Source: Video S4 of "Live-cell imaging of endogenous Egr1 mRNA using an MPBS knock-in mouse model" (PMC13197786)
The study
The authors made a knock-in mouse in which the endogenous Egr1 mRNA carries 12 pairs of MS2 and PP7 stem-loops in its 3′UTR. They derived SV40-immortalized mouse embryonic fibroblasts from it and added GFP-tagged coat proteins (MCP-GFP and/or PCP-GFP) that bind the loops, to follow transcription and single mRNAs in living cells.

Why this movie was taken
It is the cytoplasmic example for the single-mRNA tracking; a companion movie covers the nucleus. Cells were serum-starved overnight, then given 15% serum at least 30 min before imaging at 37°C. Single grey channel, GFP: spots are tagged Egr1 mRNAs; unbound coat protein also gives background fluorescence. The caption does not say whether this cell carries PCP-GFP alone or both coat proteins. Widefield streaming, 30 ms per image, stated to be shown at 3× real time; the printed clock runs from 0 to 35 s. Scale bar 10 µm.

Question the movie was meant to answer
How do individual Egr1 mRNAs move, if at all, in the cytoplasm over tens of seconds?

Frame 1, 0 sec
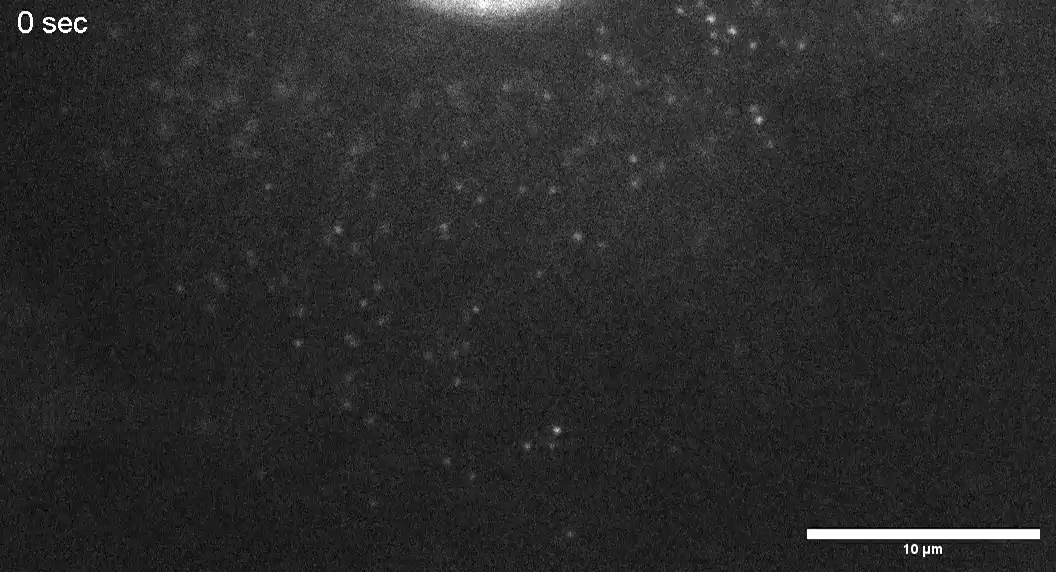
This fibroblast is in its early response to serum. From other work, growth factors act through ERK, Elk-1 and SRF to switch on Egr1 within minutes. The transcripts are exported through nuclear pores, translated into the EGR1 transcription factor and soon degraded, so the burst is brief. Here each Egr1 mRNA carries stem-loops that collect GFP-tagged coat proteins, making a single molecule visible above unbound GFP.

At least 30 minutes after serum, the cell already has dozens of separate Egr1 mRNAs in its cytoplasm, so transcription and export have been productive. The intense rim at the edge of the field is probably the nucleus, where coat proteins usually concentrate because they carry a nuclear localization signal. The mRNAs are more numerous on the nuclear side and sparser toward the periphery, with no single cluster collecting them. Fainter, blurred spots near the nucleus probably lie out of focus in thicker cytoplasm; brightness may also vary with coat-protein occupancy, or where two mRNAs overlap.

One frame cannot show motion. The movie will test whether these mRNAs diffuse freely, jiggle in confined spaces (slowed by ribosomes and cytoskeletal crowding), stay anchored, or make straight runs suggesting motor transport along microtubules.

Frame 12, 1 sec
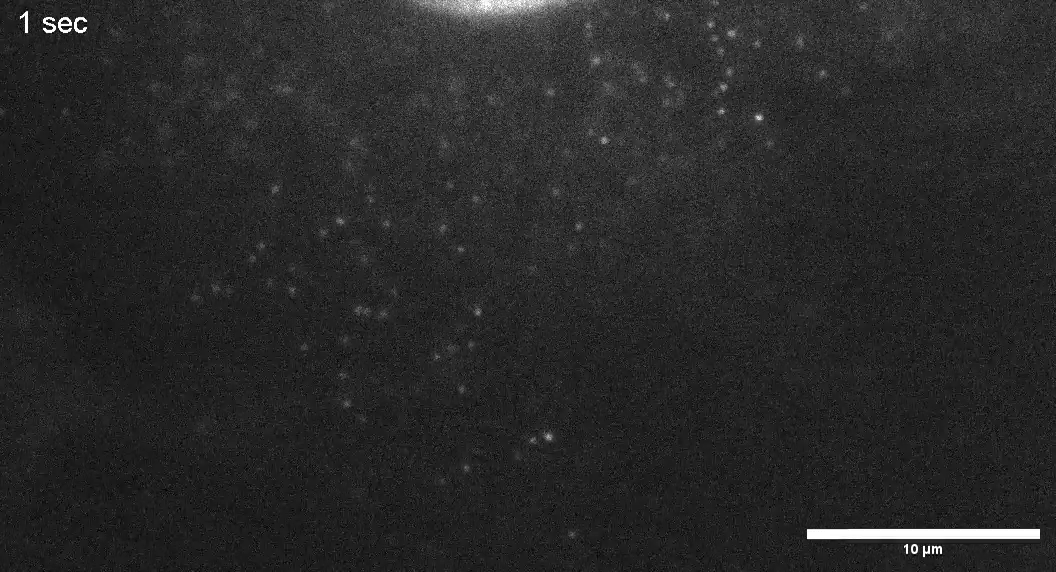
The Egr1 mRNAs are mobile, but most explore only a small neighbourhood, and neighbouring molecules behave differently. Within about a second, several sharp mRNAs between the nucleus and periphery wander back and forth and end roughly half a micrometre or less from their start. A few, including one near the periphery and one at mid-distance, barely move. Two mRNAs in the outer cytoplasm close to well under a micrometre apart yet stay separate, and their irregular steps fit chance better than assembly. Because neighbours move in different directions, drift of the whole cell cannot explain this.

This suggests slow, hindered diffusion. In other cells, ribosome-loaded mRNAs diffuse more slowly than untranslated ones, so the slowest here may be on polysomes or tethered to cytoskeleton or ER; translation is not labelled. Nearer the nucleus, some mRNAs fade while others sharpen, probably by moving through the focal plane rather than by decay or synthesis, and their identities there are uncertain. No sustained directed run is evident yet.

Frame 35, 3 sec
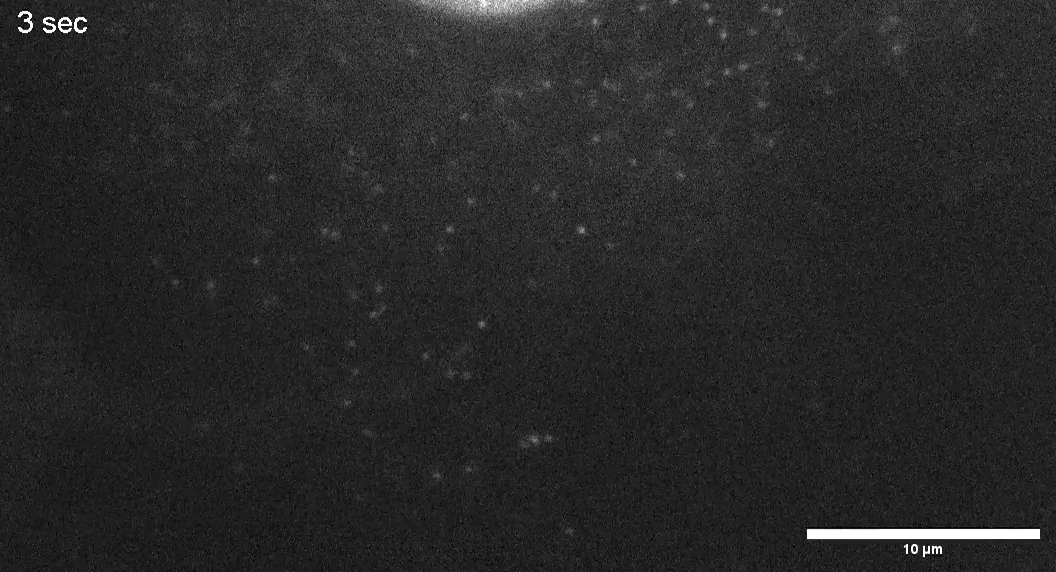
Most Egr1 mRNAs that can be followed still keep to a small area, which supports hindered diffusion. In these two seconds, one mid-distance mRNA shifts only about 0.2 µm, others shift about half a micrometre, and the outermost stays nearly fixed. At 0.1 µm²/s, the slower of two classes fitted to β-actin mRNA in fibroblasts (PMC4764586), a freely diffusing particle would typically move nearly 1 µm; the median here is about 0.4 µm. These mRNAs are therefore probably slowed by crowding, bound ribosomes or intermittent tethering, although slow molecules are the easiest to follow. Of two neighbours near the periphery, one wanders while the other holds its place, so restraint acts on individual mRNAs.

The close group in the outer cytoplasm persists: two or three mRNAs sometimes blur together, then resolve again. A shared pocket or anchor therefore becomes plausible, but slow neighbours overlapping by chance remain sufficient. Nearer the nucleus, several mRNAs sharpen while others fade, fitting axial movement through focus. No sustained straight run suggests motor transport.

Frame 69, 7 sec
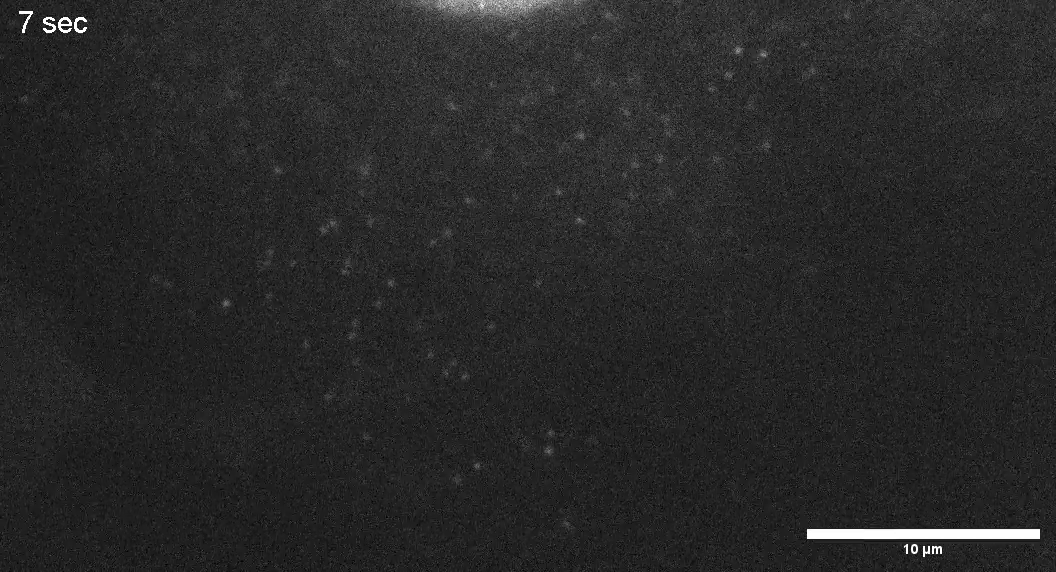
The Egr1 mRNAs still diffuse in a hindered way, and they differ more clearly from one another. Over four seconds, the bright mid-distance mRNA wanders but ends only about 0.4 µm away. Another farther out and the outermost one also finish within half a micrometre. At 0.1 µm²/s, free diffusion in the plane would typically carry them about 1.3 µm. One mRNA on the flank of the field is less restrained: it hovers, then shifts about 1 µm, mostly in the last two seconds. That slow, uneven drift could be diffusion or release from a temporary tether, and is weak evidence for motor transport.

The close group in the outer cytoplasm loosens: two of its mRNAs appear about 2 µm apart at clock 4 sec, and two are within a micrometre again by 7 sec, though exchange with neighbours is possible. This weakens my earlier idea of a shared pocket or anchor.

Sharp mRNAs become sparser near the nucleus as its rim also dims, so bleaching and defocus explain this better than mRNA decay.

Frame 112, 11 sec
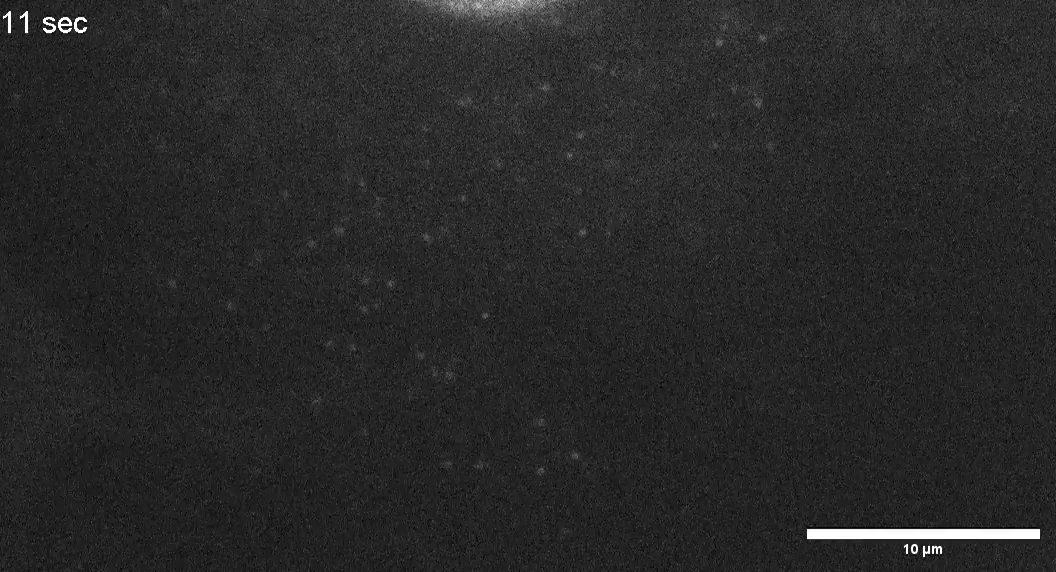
The Egr1 mRNAs show a spectrum of restraint, from fixed to slowly wandering. One between the nucleus and mid-cytoplasm holds its place to about 0.1 µm for the full four seconds, while a second molecule that becomes visible beside it shifts position. Such stillness is hard to explain by crowding alone; this mRNA is probably tethered, perhaps through polysomes to ER or cytoskeleton, though neither is labelled.

Farther out, another mRNA jumps about 1 µm within the first second, then drifts back and ends half a micrometre from its start. Several others jitter over 0.3–0.6 µm. Reversing paths fit hindered diffusion in a crowded or partly enclosed space better than motor transport, and no sustained run appears.

In the outer cytoplasm, two mRNAs initially 0.8 µm apart spread to about 2 µm, and a third becomes visible between and beside them, probably rising into focus. Their separation further weakens the shared-anchor idea. The outermost mRNA fades in place, consistent with bleaching or defocus; decay cannot be inferred.

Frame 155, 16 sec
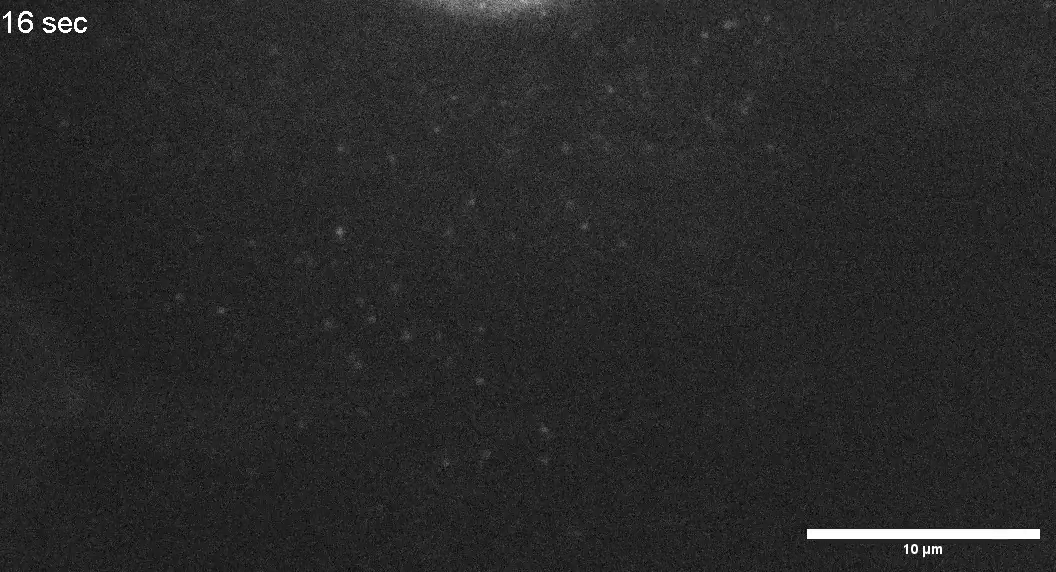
The Egr1 mRNAs keep moving by hindered, back-and-forth diffusion. The brightest one in mid-cytoplasm wanders about 1 µm by clock 13 sec, then returns almost exactly to its starting point. This path could reflect an elastic tether, a loosely enclosing pocket or chance. It differs from an mRNA that never leaves its spot, so little net movement alone does not establish fixed anchoring.

Other mRNAs are more restrained: two closer to the nucleus finish about 0.4 µm from where they began, against roughly 1.4 µm expected for free diffusion in the plane at 0.1 µm²/s. Between the nucleus and mid-cytoplasm, two mRNAs close from about 1.8 µm to about 0.6 µm at 15 sec without merging, then separate to 1.1 µm, probably a passing encounter rather than stable assembly.

In the outer cytoplasm, two others also converge, but only one remains distinguishable nearby, so overlap or loss of focus is likelier than decay. No sustained run suggests motor transport.

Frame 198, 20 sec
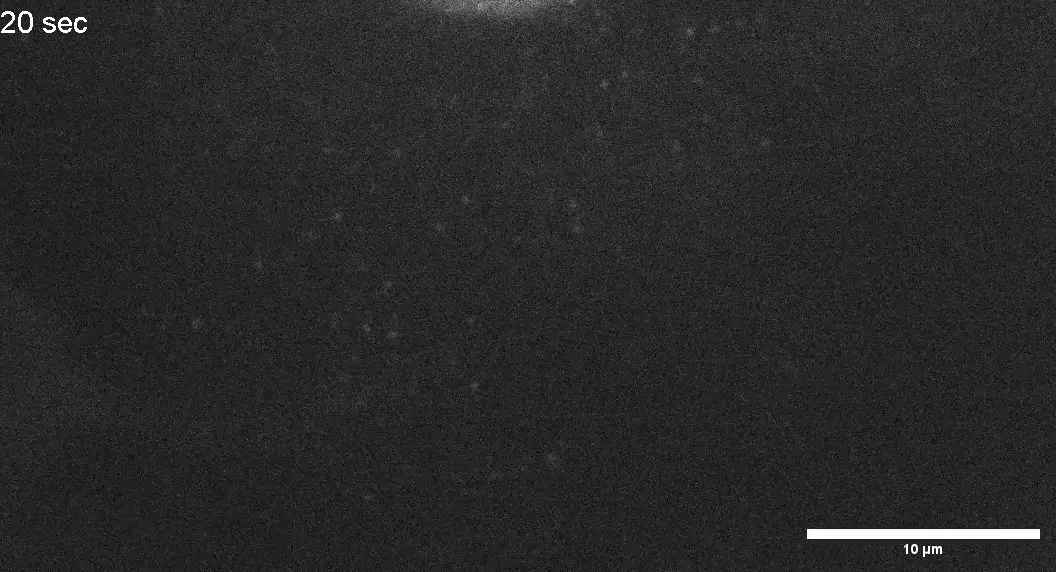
The Egr1 mRNAs still differ in how tightly they are held. One between the nucleus and mid-cytoplasm stays within about 0.3 µm for four seconds, against roughly 1.3 µm expected at 0.1 µm²/s, so polysome loading or a tether probably restrains it. The bright mid-cytoplasmic mRNA instead moves about 1.2 µm toward the nucleus from 17 to 19 sec, then falls partly back. That reversal again fits loose confinement or diffusion better than motor transport. Another, on the flank, drifts about 1.2 µm outward in uneven steps, too slowly and irregularly to indicate a motor.

The restrained mRNA is one of the pair that came close at 15 sec. Its neighbour approaches again from 1.1 µm, overlaps it around 19 sec, and the two then part to 1.1 µm. Because one partner hardly moves, a wanderer re-meeting a held mRNA by chance explains this at least as well as a shared compartment, although the two could have exchanged identities while overlapping.

Fewer mRNAs are distinguishable in the outer cytoplasm, where defocus and bleaching prevent any inference of decay.

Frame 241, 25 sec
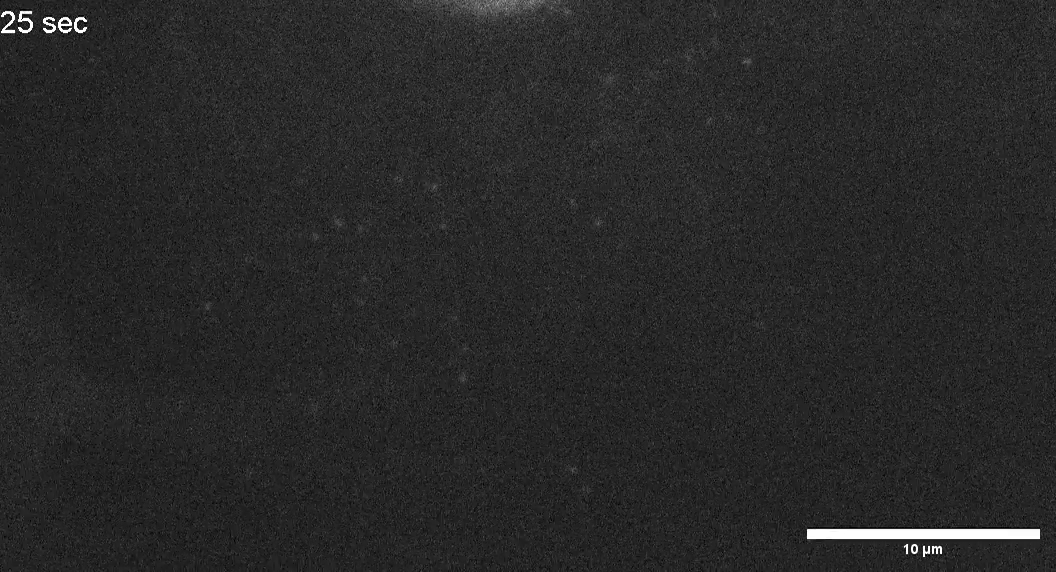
The Egr1 mRNAs continue to diffuse slowly, each restrained to a different degree. The pair that met twice now parts from 1.1 to about 1.8 µm, then narrows to 1.4 µm. One partner ends within about 0.1 µm of its start while the other moves almost 1 µm away, against the roughly 1.4 µm expected at 0.1 µm²/s. This further favours a wanderer passing a more tightly held mRNA, perhaps one on polysomes or tethered, over a shared compartment.

Farther out, one mRNA creeps about 1.2 µm toward the nucleus by 22–23 sec, then falls partly back. On the flank, probably the same mRNA that drifted outward earlier now turns back toward the nucleus, ending about 0.8 µm away. Such reversals argue against sustained motor transport.

At the outer limit, two mRNAs end about 1 µm apart where one was distinct before; the second probably entered focus. Losses elsewhere fit defocus or bleaching and do not show decay.

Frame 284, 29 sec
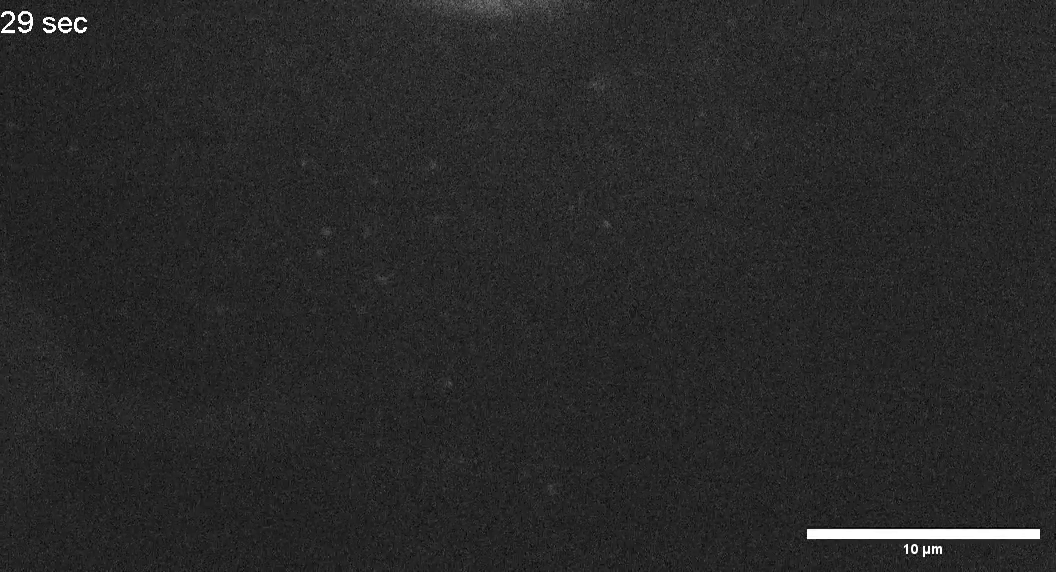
Most Egr1 mRNAs remain slowly mobile, with restraint differing even between close neighbours. Between the nucleus and mid-cytoplasm, one molecule stays within about 0.2 µm until 28 sec. It is probably the held partner of the earlier pair, and an mRNA has now kept to that spot for about 14 sec, against more than 2 µm expected at 0.1 µm²/s. Its neighbour, 1.4 µm away, ranges over 0.7 µm and ends only 0.4 µm from its start. This supports local tethering of individual mRNAs, with heavy ribosome loading perhaps adding to it, although translation is not labelled. A third, nearer the nucleus, hovers within about 0.3 µm after an initial shift.

Others wander farther. Two neighbours part from 1.5 to about 2.5 µm, one moving sideways and the other toward the nucleus. The bright outer-cytoplasmic mRNA drifts half a micrometre one way, then about a micrometre back, which again favours diffusion over sustained motor transport.

The outermost pair is still about 1 µm apart at 26 sec, closes to about 0.5 µm at 27 sec and overlaps by 28 sec, after which one member is mostly indistinguishable. As the cell's fluorescence fades, bleaching, defocus or overlap could explain this; neither assembly nor decay is established.

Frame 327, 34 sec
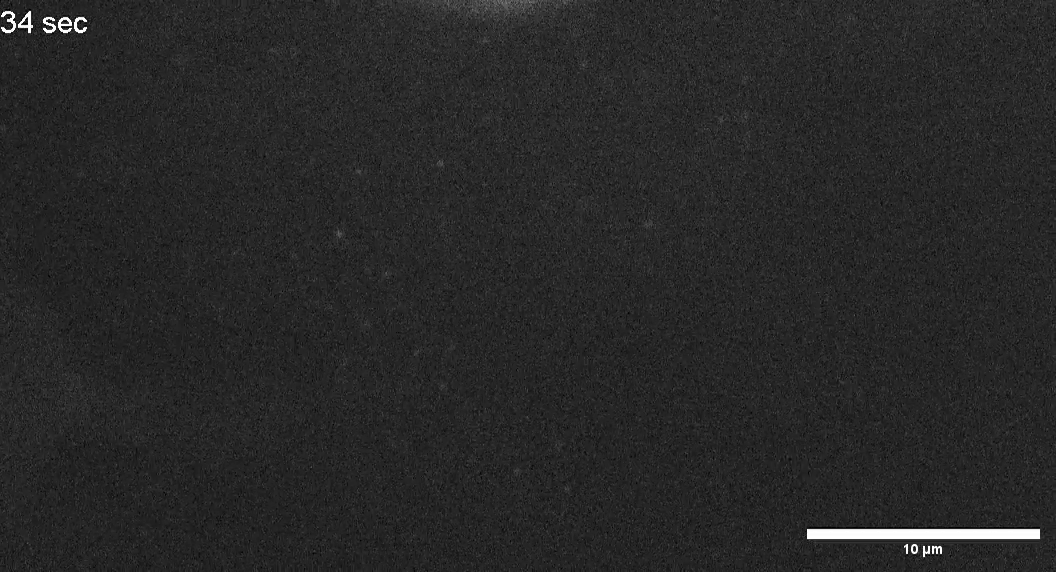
Near the end of the movie, the Egr1 mRNAs still diffuse slowly and unevenly. One between the nucleus and mid-cytoplasm remains within about 0.3 µm whenever visible. Another, farther out, moves 0.6 µm toward the nucleus by 30 sec, falls back and ends half a micrometre away, against 1.4 µm expected at 0.1 µm²/s. The bright outer-cytoplasmic mRNA, the recent wanderer, makes one more short shift and from 31 sec stays within about 0.2 µm. One molecule can therefore pass from wandering to tight restraint, as if it had bound something fixed, though the frames do not show what holds it.

On the flank, one mRNA stays within about half a micrometre throughout. A second becomes visible about 1.5 µm farther out at about 31 sec and holds its place within about 0.3 µm. Both are visible together, so the second probably rose into focus, and no mRNA crossed the gap.

Overall, the cell's mRNAs range from nearly fixed to wandering, without clear sustained transport. Bleaching and defocus leave decay untested, and tethering or polysome loading remains inferred.

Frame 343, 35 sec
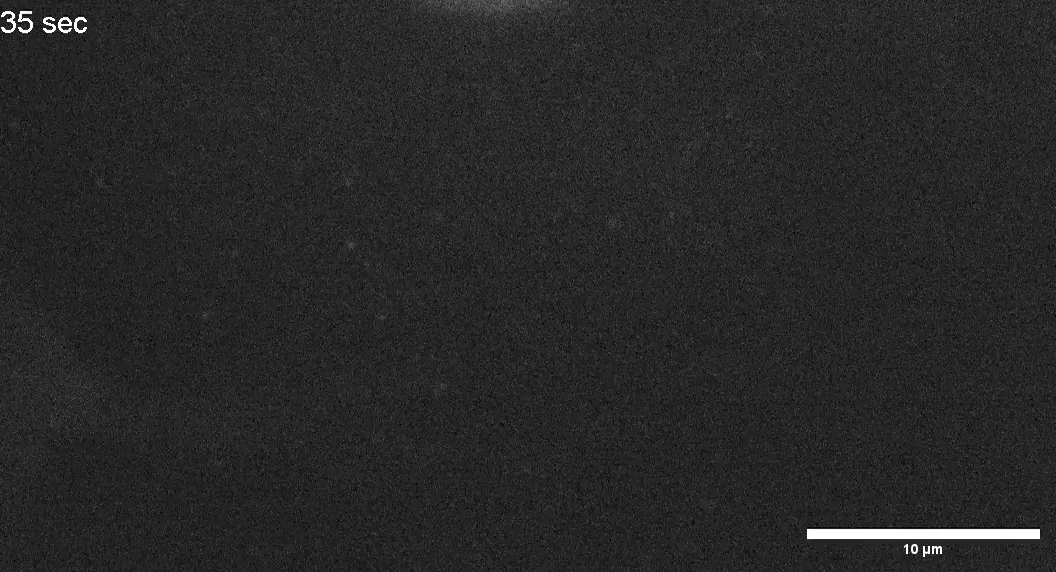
The Egr1 mRNAs end the movie as mixed as before: one in the outer cytoplasm stays within about 0.1 µm throughout, while the bright one nearer the nucleus first hovers, then shifts about 0.6 µm outward. At 0.1 µm²/s, free diffusion over these 1.7 seconds would typically give about 0.8 µm, so this mRNA's net restraint shows only over longer times, as expected for loose confinement or intermittent tethering. The fixed one is the mRNA that wandered until about 31 sec and has since held its place for more than four seconds. It more probably has a firm hold, perhaps through polysomes on ER or cytoskeleton, which this movie cannot show.

On the flank, the two neighbouring mRNAs finish about 2.5 µm apart. The inner one returns to the same place whenever visible; the outer one, restrained until now, seems to move outward by about 1 µm, so restraint may be released as well as gained.

No clear motor run appears. With so few mRNAs still distinguishable after bleaching, these survivors cannot represent the whole population or reveal decay.

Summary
Serum switches on Egr1 in fibroblasts, from other work through ERK, Elk-1 and SRF. The transcripts are exported, translated and soon degraded. Here the cell already has over a hundred coat-protein-labelled Egr1 mRNAs in its cytoplasm at 0 sec, denser toward the nucleus and reaching far into the periphery.

From 1 to 7 sec, most mRNAs that can be followed explore about half a micrometre, while a few barely move and one holds still, then shifts about 1 µm. From 11 to 25 sec, some stay within 0.1–0.4 µm, while others wander about 1 µm and often fall back; a wanderer comes close to a nearly fixed mRNA at 15 sec and overlaps it at 19 sec, then leaves. From 29 to 35 sec, the survivors remain mixed, and one wanderer becomes fixed from 31 sec.

This fits hindered diffusion, with some molecules probably tethered or loaded with ribosomes, though neither was labelled. The nucleus, the cytoplasmic haze and the mRNAs all fade to about a fifth or a quarter of their starting signal, so bleaching, with defocus, best explains the fall to fewer than twenty visible mRNAs by 35 sec. Decay cannot be judged.

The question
The movie largely answers this. Cytoplasmic Egr1 mRNAs do move, mostly by slow, back-and-forth wandering, and neighbours differ. The root-mean-square displacement is about 0.4 µm after 1 sec but only 0.55–0.7 µm after 4 sec, less than the doubling expected of free diffusion. The apparent diffusion coefficient falls from about 0.04 µm²/s at 1 sec to 0.02–0.03 at 4 sec. In fibroblasts, β-actin mRNA fits two classes, 0.4 and 0.1 µm²/s, and shifts to the faster one when puromycin removes ribosomes (PMC4764586). The Egr1 mRNAs followed here are slower than both.

The authors sort tracks into stationary, corralled, diffusive and directed. This movie clearly shows nearly fixed and slowly wandering molecules. Straight runs of about 1 µm in a second are no commoner than random steps of the same size would give, so motor transport is absent or rare among these mRNAs. Fast mRNAs and those that leave focus are undercounted, and the values assume the printed clock is real time.

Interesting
1. Individual mRNAs probably switch between restraint and wandering. One in the outer cytoplasm ranges over more than 1 µm from 20 to 31 sec, then stays within 0.2 µm to the end; one on the flank holds within 0.3 µm from 11 to 14 sec, then drifts about 1.6 µm outward by 18 sec. This could mean binding to and release from something fixed. Confidence is moderate. Tracking with sparser labelling, before and after puromycin and with an ER marker, would test ribosome and ER involvement.

2. A nearly fixed mRNA can sit beside a mobile one. Between the nucleus and mid-cytoplasm, one spot keeps an mRNA within about 0.2 µm from 14 to 28 sec while a neighbour comes and goes. Restraint therefore probably acts on single molecules rather than whole regions. Confidence is moderate, since the two could have exchanged while overlapping at 19 sec. Imaging nascent EGR1 peptide with a SunTag reporter would show whether the fixed ones are translating.

3. At 0 sec the mRNAs occupy some sectors around the nucleus and are sparse in another. The diffuse coat-protein haze is also faint there, so thin cytoplasm or the cell's edge is likelier than localized retention. Confidence in the pattern is moderate, in the cause low to moderate. Three-dimensional smFISH with cell-outline, ER and microtubule markers, across many cells, would separate these.

